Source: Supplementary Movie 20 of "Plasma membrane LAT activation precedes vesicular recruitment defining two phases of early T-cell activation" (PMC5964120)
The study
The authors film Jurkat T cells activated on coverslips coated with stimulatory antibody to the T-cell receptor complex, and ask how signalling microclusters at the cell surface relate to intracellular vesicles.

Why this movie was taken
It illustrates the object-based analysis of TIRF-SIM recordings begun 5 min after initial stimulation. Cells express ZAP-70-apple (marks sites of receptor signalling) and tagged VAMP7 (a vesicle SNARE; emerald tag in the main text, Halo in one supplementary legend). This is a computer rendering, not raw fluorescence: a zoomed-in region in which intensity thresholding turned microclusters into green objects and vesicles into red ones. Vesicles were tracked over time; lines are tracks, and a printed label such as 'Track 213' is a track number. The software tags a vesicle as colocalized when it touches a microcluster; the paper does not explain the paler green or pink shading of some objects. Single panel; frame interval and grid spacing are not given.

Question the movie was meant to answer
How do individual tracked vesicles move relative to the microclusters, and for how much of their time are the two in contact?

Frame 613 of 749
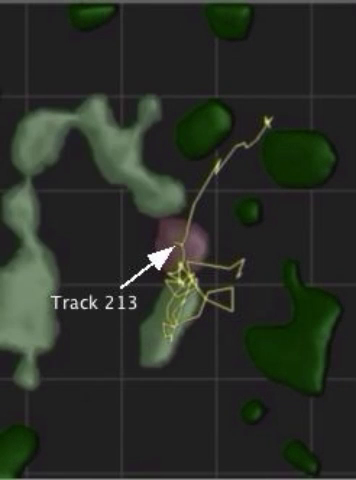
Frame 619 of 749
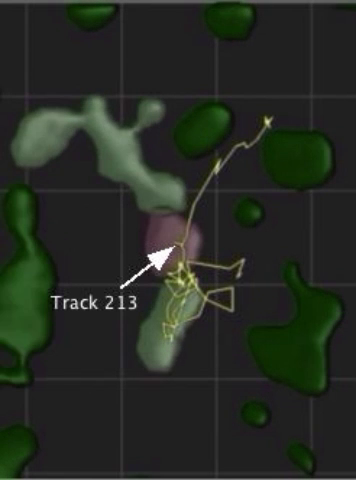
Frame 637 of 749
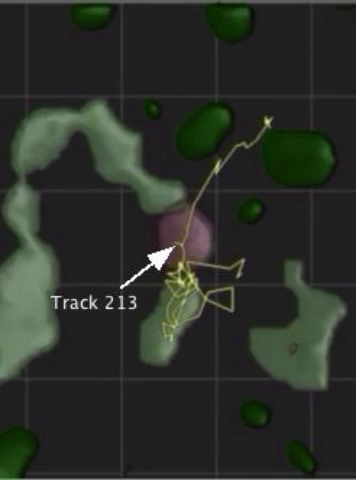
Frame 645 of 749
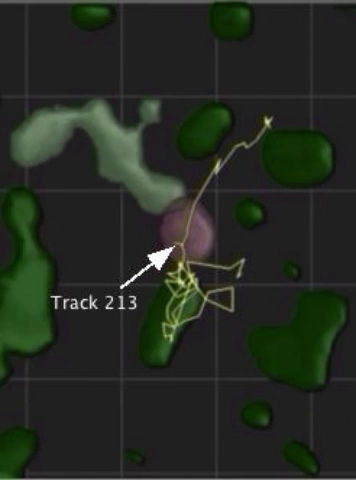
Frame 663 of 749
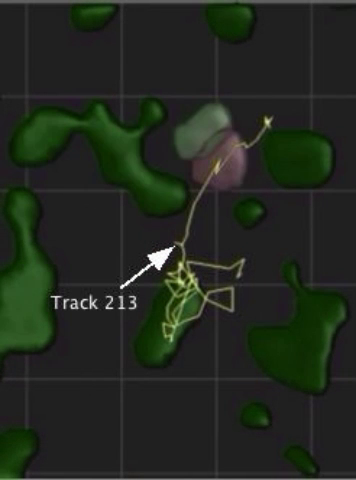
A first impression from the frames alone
ZAP-70 lobe thins while the vesicle abuts its tip and refills when it leaves. Frames: the lobe is full and round at 578-599, visibly thinner at 613-645 while the VAMP7 vesicle sits against it, and full again at 663 once the vesicle has moved on. The lobe's far edge also retracts, so the vesicle covering part of it does not fully explain the change. Pale shading alone does not either, because the same lobe is thick and pale at 163-257. Inference: contact may locally lower ZAP-70 through steric exclusion, membrane deformation or altered binding. The notes say visited clusters are unchanged. This is one event and depends on a threshold.

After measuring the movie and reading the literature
Cluster thinning beside vesicle is probably an artefact
In a computer rendering, one lobe of a T-cell signalling cluster looks thinner for about two time points while a vesicle touches it, but this happened in one of six touched spells, is partly a drawing effect, and on average did not appear in the fluorescence of a companion movie.

The claim is that a ZAP-70 microcluster thins at its lower lobe while a VAMP7 vesicle touches it, and refills when the vesicle leaves. The test that would settle it, unthresholded ZAP-70 in this lobe, cannot be run: Movie 20 is a rendering, and I could not find its field in Movie 16.

What is seen: the lobe, about 49 px thick when untouched, falls to 36.0 and 39.6 px at files 637 and 645, and is 49.9 px at 663. The edge facing away from the vesicle moves by up to 7.6 px, so the first reader was right that overlap does not cover everything.

What reduces it: when the software paints this cluster pale, the lobe measures about 3 px thinner even with the vesicle elsewhere. Against that baseline only two time points are strongly thin. Overlap lenses cross the near edge. Of six tagged spells, one shows clear thinning; two others are about 4% thin. At 673 the lobe is tagged again with the vesicle adjacent and has normal pale thickness.

What speaks for a real change: the untagged lobe dropped 13-16% in 2 of 19 steps early in the movie, but never by 10% in 35 later steps. The event is therefore unusual for its period. A second microcluster, the oval, also shrinks in both its visits, though mainly on the vesicle-facing side, where overlap is drawn.

Movie 16 shows fluorescence from the same kind of experiment, compressed and possibly from another cell. After leak correction, none of 68 contact episodes shows a ZAP-70 dip of 10% or more, against 0.9 expected by chance; at a stricter cutoff it is 1 of 35, against 0.3. The 68-episode mean is +1.4% (null +0.2 +/- 0.5%). A 15% dip planted in the movie gives -6.3%, so the average would have shown a common effect. Single episodes are poorly resolved: only 13 of 68 planted dips pass 10%. Residual colour leakage could also hide a small dip. A rare effect remains possible.

The paper plots contact for track 213 without ZAP-70 area or intensity. Its kinetic figures show LAT, Grb2, PLCg1 and SLP-76, not ZAP-70, rising around vesicle arrival. Its Methods describe an enhancement filter and hand-chosen thresholds; that these moved this outline is inference. Six searches found no report of the effect.

I conclude that this is one brief rendered thinning in one cluster, most likely colour state, overlap and segmentation fluctuation, possibly with spontaneous remodelling. Cause by vesicle contact is untested in this lobe and unsupported in Movie 16; no mechanism was tested.

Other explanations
1. Spontaneous movement or remodelling of the cluster, coincident with contact, about 19%. For: far edge already at 169.5 at 603, before tagging, with thickness unchanged (48.7); large early untagged swings. Against: 0 of 35 late untagged drops of 10% or more.
2. Contact locally lowers ZAP-70 (exclusion, membrane deformation, altered binding), about 7%. For: timing; far-edge retraction; weaker dips at two other tagged spells (335: 44.5, 369: 44.7 px, about 4%); the upper oval also shrinks when visited in both visits (about 103-155 and 663-715), with its far edge moving 2-5 px at some points of the second. Against: the oval loss is mainly on the vesicle-facing side where overlap is drawn; 1 of 6 spells; 0 of 68 Movie 16 episodes. No measurement separates the three mechanisms.
3. Global focus or illumination dip, about 2%. The oval and square are not reduced at 637-645; the big right cluster is about 3-7% smaller, partly pale. Movie 18 does show global dips, gain to 0.49.
4. Drift: excluded, below 0.7 px over 603-653.
5. Vesicle light leaking into green: present in Movie 16 background (+4 to +12 grey levels under strong red). It could mask a real dip there, and in Movie 20 could thin an outline only through the filter (inference).

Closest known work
PMC5964120 (source; opened): same movie; reports contact time, and rises of LAT, Grb2, PLCg1 and SLP-76 with vesicle recruitment, the opposite direction and other proteins. PMC6336795 (opened, passages only): the nearest other paper; TIRF-SIM of ZAP-70 microclusters, with ZAP-70 and LAT domains segregated; no vesicle-linked ZAP-70 thinning in the passages read. PMC9963302, PMC6599081, PMC7916135 (not opened; abstracts in searches): clathrin-driven TCR release, and LAT vesicle traffic. Left as new: only one unexplained far-edge retraction over two time points.

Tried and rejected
Per-pixel red/green test in Movie 16: green 10% higher where red is high; not read as biology because red leaks with green (slope 0.23). First spot detector: 11,570 events, too many to be vesicles, replaced by a leak-corrected one. Its injection recovered -15%, but was added after baseline removal; injected before, recovery is only -5 to -6%, so I withdraw the claim of almost full recovery. Object area in Movie 16: +2% with contact, same leak problem. Movie 17: -8 to -10%, but null -13 to -18% because of the overlay; discarded. Movie 18: +3 to +8%, within about 2 SD of null. Locating Movie 20 in Movie 16 failed. I also withdraw my statement that ordinary outline flicker alone matches the event: it does early, not late.

